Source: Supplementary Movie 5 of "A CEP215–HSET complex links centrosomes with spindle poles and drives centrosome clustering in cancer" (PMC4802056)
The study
The authors work on how centrosomes and mitotic spindle poles relate to each other in dividing vertebrate cells. They study the centrosomal protein CEP215 and the minus end-directed microtubule motor HSET (a kinesin-14), using gene targeting in the chicken B cell line DT40 and filming mitosis in the resulting lines.

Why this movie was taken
It is one of a set of live recordings of wild-type and mutant DT40 cells. This one shows an HSET knockout cell (no HSET protein) expressing GFP-EB3, which labels microtubules, chiefly their growing ends, and so shows the spindle and the sites where microtubules are organised. Single panel, greyscale, brighter meaning more GFP-EB3. Spinning-disc confocal, z-steps of 1.5 µm, cells on concanavalin A-coated glass at 40 °C. One frame every 5 min; the red clock (h:min:s) runs from 0 to 1 h 30 min. No scale bar is given.

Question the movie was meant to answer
How do the spindle and the centrosomes look and behave during mitosis in a cell without HSET?

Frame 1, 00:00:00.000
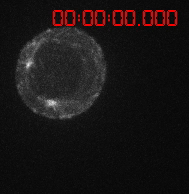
This DT40 B cell is preparing for mitosis, probably in prophase: its duplicated centrosomes have already parted, but the nucleus still looks closed. GFP-EB3 binds growing microtubule plus ends, so the two bright foci, each with short rays, are most likely the centrosomes, where nucleation is dense enough for newly growing ends to crowd together. They sit against the nuclear surface about a quarter of its circumference apart. The large dark interior is the nucleus, which excludes most GFP-EB3, while microtubules run through the thin cytoplasmic shell of this lymphocyte, including a bundle that curves along the nucleus from one centrosome.

In vertebrate cells generally, kinesin-5 pushes centrosomes apart, and once the envelope breaks down, microtubules from centrosomes and around chromatin form a bipolar spindle. Minus end-directed motors, dynein and HSET, cross-link and slide microtubules, gathering minus ends into poles, while proteins such as CEP215 help tie centrosomes to those poles. This cell has no HSET, so the movie tests whether the remaining machinery can focus the poles, keep centrosomes attached to them and complete division. So far, both centrosomes organise microtubules and have separated without HSET, but no spindle exists yet, so pole focusing and attachment remain untested.

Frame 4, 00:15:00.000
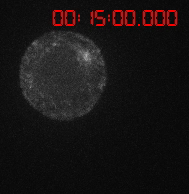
The cell is probably moving from prophase into nuclear envelope breakdown. Up to 10 min the nucleus held GFP-EB3 at little more than half the cytoplasmic level; its interior now reaches about four-fifths and its edge has blurred, as expected if the envelope has become leaky and cytoplasmic protein is mixing in. An optical section grazing the nucleus could look similar, so this needs confirming.

Before this, the centrosomes parted widely. They lay about 90° apart around the cell at the start and about 170° apart by 10 min, each with a strong aster and one sending microtubules along the nuclear surface. At 5 min they appeared closer, about 40°, but one was faint and may have been partly out of the focal plane, so a real approach is uncertain. Kinesin-5 pushing probably drives the net separation, with dynein pulling or nuclear rotation possible contributors; none of these is reported here. HSET is not needed for wide centrosome separation in this cell. Only one clear aster remains now, more diffuse than before; its partner has most likely left the focal plane. No spindle is visible yet, so pole focusing is still untested.

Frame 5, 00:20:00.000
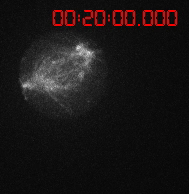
The cell has entered prometaphase and built a spindle within five minutes, which confirms that the nuclear envelope has broken down. GFP-EB3 now fills the former nuclear region with a fibrous, elongated array, while the surrounding cytoplasm has dimmed. Microtubule growth has evidently shifted into the spindle, probably through nucleation at centrosomes and around chromatin, with the old cytoplasmic network disassembling.

The array has two ends but neither tapers cleanly. At one, a bright focus, probably a centrosome, sits on the corner of a broad, ragged band of microtubules. At the other, the likely second centrosome lies at the cell cortex, joined to a wide spindle body by a narrow bridge and sending a short astral bundle along the cortex. So bipolarity can arise without HSET, but minus ends look poorly gathered and one centrosome may be pulled outward, perhaps by cortical dynein. Early prometaphase spindles are often irregular, so whether this persists is the real test.

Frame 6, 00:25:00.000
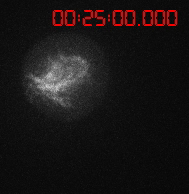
The cell is still in prometaphase, and its spindle has become more compact without gathering its poles. GFP-EB3 now marks a shorter, rounder body. The end that had a bright corner focus closes as a broad, dim arc with no focus. The other end is brighter but wide and splayed: a band of microtubules runs across it, reaching toward the cortex on one side and continuing on the other as a bundle that was only a faint strand five minutes ago.

Neither centrosome is now distinct. They may have left the focal plane as the spindle tilted, which could also explain part of the shortening, so their loss from view is not evidence of detachment. The splayed end fits weak cross-linking of minus ends without HSET, with dynein and NuMA probably providing what focusing there is. The side bundle may be astral microtubules from an off-axis centrosome, or spindle fibres that escaped the pole. Poor focusing has thus lasted at least five minutes.

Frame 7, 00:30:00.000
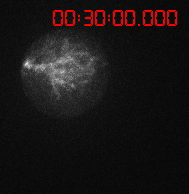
One centrosome is now clearly separated from the spindle body, although microtubules still tether it. A compact, intense GFP-EB3 focus, most likely this centrosome, sits at the cortex. A narrow bundle spans about a quarter of the cell's diameter from it to a broad spindle body. The return of this focus supports the view that it had only left the focal plane at 25 min, and it repeats the 20 min arrangement, so the displacement is probably not just a passing early-prometaphase irregularity.

The spindle body does not taper into the tether along its whole width: its near side is broad, and a stray bundle leaves the far corner. Without HSET, many minus ends are probably not drawn to the centrosome, while cortical dynein pulling on astral microtubules could draw it outward. The opposite end remains broad and dim with no distinct focus, so the second centrosome cannot be judged. There is no sign of anaphase; darker patches within the spindle may be chromosomes, but they are unlabelled.

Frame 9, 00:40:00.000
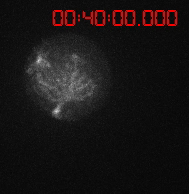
The cell still holds a broad, poorly focused spindle, and now both centrosomes probably lie outside it. One intense GFP-EB3 focus sits close to the cortex, joined to the wide spindle edge by a short, narrow stalk. The other lies a little deeper, almost a third of the cell's circumference away, with a short tuft of microtubules and a less clear link to the body. Foci only about 105° apart do not mark opposite ends of one axis in this view, though a tilted spindle could exaggerate the mismatch.

Five minutes ago the foci were more diffuse and lay against or within the spindle body, so the separation is probably dynamic: cortical dynein may pull centrosomes outward through astral microtubules, while weak cross-linking without HSET fails to hold the minus ends to them. Spindle rotation may add to this, and I cannot tell which focus is which across five-minute gaps. Both remain strong nucleators, so the defect looks like one of attachment. There is no anaphase some 20 to 25 minutes after envelope breakdown, by which time the wild-type cell of this series was already elongating in anaphase.

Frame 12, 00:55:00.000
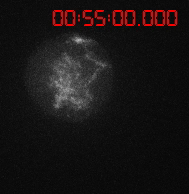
One centrosome has lost its visible connection to the spindle altogether. At 45 min two GFP-EB3 foci lay on well-separated sides of the cell: one faced the spindle body across a dim gap, while a continuous bridge still joined the other to it. The unlinked focus has stayed at the cortex since, now flattened along it with microtubules spreading beside it, as expected if cortical dynein reels in its asters. Between it and the body the signal falls to nearly the cytoplasmic level, though a tether out of focus remains possible.

The bridged focus was gone from its place at 50 min, when a small second focus appeared inside the cell on the detached centrosome's side. To be the same centrosome it would have had to cross some 70% of the cell's diameter in five minutes, so the bridged one may instead have left the focal plane and the new focus be the tip of escaped fibres or a pericentriolar fragment. A bent bundle now occupies that region, reaching the cortex without a compact focus and turning back toward the spindle, which favours escaped fibres.

The spindle persists but is ragged, its far end split into two prongs. So chromatin-driven assembly and cross-linking probably sustain it, while minus ends stay poorly gathered. Anaphase has not begun 35 to 40 minutes after envelope breakdown, perhaps because the checkpoint is still active, though chromosomes are not labelled.

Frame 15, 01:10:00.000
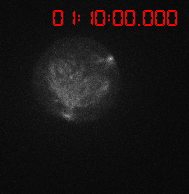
The spindle persists without dividing and is now strikingly asymmetric: one end converges toward a centrosome, while the other is broad and open. By 60 min a compact GFP-EB3 focus, probably the second centrosome, sat on a short stalk at the converging end, close to where a bridged focus lay at 45 min, and that link is still visible as a narrow neck. The centrosome had therefore probably just left the focal plane in between, and the 55 min bent bundle was more likely escaped spindle fibres, though tracking across five-minute gaps is uncertain.

The detached centrosome has stayed at the cortex and moved steadily along it, about 45° or an eighth of the circumference in 15 minutes. From 60 min the spindle body and the coupled centrosome turned only some 5 to 15°, and in the opposite sense, so rotation of the whole cell in this plane does not explain the movement; cortical dynein pulling is a likely cause, not shown here. It sends short microtubules inward but has no clear bridge to the body. So without HSET one centrosome can remain loosely coupled while its partner stays lost for at least 15 minutes.

The body has become wider, dimmer and less fibrous, suggesting disorganisation, although bleaching could contribute to the dimming. Neither chromosome-separation geometry nor a furrow is visible, some 50–55 minutes after envelope breakdown.

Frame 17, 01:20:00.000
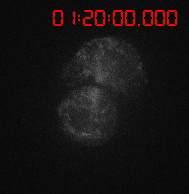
The cell has left its long prometaphase-like state and divided, so HSET is not essential for anaphase or furrowing here. Within five minutes the cell lengthened and its dense spindle gave way to a dim, diffuse array, probably anaphase, with a curved band near the end where the coupled centrosome had been. Five minutes later a deep furrow separates two daughters, unequal in size in this plane. GFP-EB3-rich bundles face each other across the furrow, most likely the central spindle being compacted by the contractile ring.

The loss of the dense array fits falling Cdk1 activity after checkpoint release, about 50–60 minutes after envelope breakdown. One daughter has a dark rounded area bordered by microtubules along the cortex, probably a re-forming nucleus. The fading at 70 min was therefore not spindle failure.

Neither centrosome is now a compact focus, whereas in the wild-type cell of this series both stayed bright at opposite ends through anaphase and furrowing. Nucleation may have dropped, or they are out of plane. At 75 min only small, weak cortical spots lay on the side where the detached centrosome had been, and none can be assigned to it. Which daughter inherited it, and whether the unlabelled chromosomes segregated evenly, cannot be judged.

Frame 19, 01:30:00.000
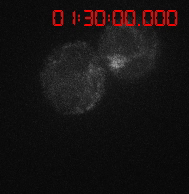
The cell is finishing division and its daughters are returning to interphase. The furrow has held: after passing through a lobed, overlapping shape at 85 min, probably from cortical blebbing or rolling of the pair, two rounded daughters lie side by side with a narrow contact. They are now closer in size, so the inequality at 80 min was probably partly an effect of the plane. Abscission cannot be judged.

The large dim interiors, edged by cortical microtubules, are probably re-formed nuclei. One daughter has a broad, intense GFP-EB3 patch beside the contact. A bright patch beside the cleft at 85 min may be its beginning. It is more likely a centrosome with a regrowing aster than a midbody, although leftover central-spindle microtubules could contribute: in the wild-type cell of this series both daughters carried such a patch by the contact soon after furrowing, and centrioles in some other cells migrate toward the bridge late in cytokinesis, though not always (PMC2893098). A faint band runs from it between two dim areas, so this nucleus may be lobed.

The other daughter has only a weak streak near the contact, unlike the wild-type pair, so its centrosome may be out of plane, less active or absent. Without HSET, this cell therefore divided after a long mitosis with poorly focused poles and centrosome detachment. Equal inheritance of centrosomes and chromosomes remains unproven.

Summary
In vertebrate mitosis, centrosomes and chromatin both generate microtubules, while motors and cross-linkers gather minus ends into poles and hold centrosomes there. This DT40 cell divided without one of those motors, HSET. Its centrosomes, already separate at 0 min, lay almost on opposite sides of the nucleus by 10 min. The nuclear boundary blurred at 15 min, and by 20 min a spindle filled the nuclear region, showing that the envelope had broken down. From 20 to 70 min the spindle stayed broad and ragged. One or both centrosomes repeatedly lay near the cortex, at first tethered by narrow bundles (20–40 min); one then lost its visible link (from about 45 min) and moved along the cortex. Cortical dynein pulling on astral microtubules, with too little cross-linking to resist it, could explain this. The dense spindle gave way to a probable anaphase array at 75 min, a furrow separated two daughters by 80 min, and nuclei had probably re-formed by 90 min.

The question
The movie answers this partly. Without HSET, this cell built a spindle and divided, but its poles were poorly focused and its centrosomes often sat away from the spindle body. The 20 and 40 min frames show tethered centrosomes beside broad spindle ends. The 70 min frame shows one centrosome on a short neck and the other at the cortex with no clear bridge. Both still nucleated microtubules, so coupling seems to fail rather than centrosome activity. In the wild-type cell of the same series the two foci sat at the spindle's ends, and the elongated anaphase cell appeared 15 min after the first spindle frame, against 55 min here. A second HSET-knockout cell in the series, with a multipolar spindle, also carried foci on stalks beyond its poles. Single cells cannot prove that HSET loss caused these features or the delay. Unlabelled chromosomes and possible out-of-focus tethers limit the reading further.

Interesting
The detached centrosome travelled about 45° along the cortex (55–70 min) with short microtubules reaching inward. From 60 min the spindle body and coupled centrosome turned only slightly, and the opposite way, so whole-cell rotation in the plane does not account for it. Cortical dynein may drive this; I am fairly sure of the movement, less of the cause. Tracking labelled centrosomes against chromosomes in 3D, with and without acute dynein or LGN inhibition, would test it.

The cell spent nearly an hour in mitosis and then divided while a centrosome was apparently still detached at 70 min. Slow kinetochore attachment may have kept the checkpoint active until the spindle sufficed. This is a guess; imaging chromosomes and Mad2, and adding an Mps1 inhibitor, would test it.

At 90 min one daughter had a strong GFP-EB3 patch beside the contact, while the other had only a weak streak; in the wild-type cell both daughters had a strong patch there. Centrosomes may have been inherited or reactivated unequally, but focal plane or leftover central-spindle microtubules could explain it, so confidence is low. A centriole marker followed through division, with full z-stacks, would decide.

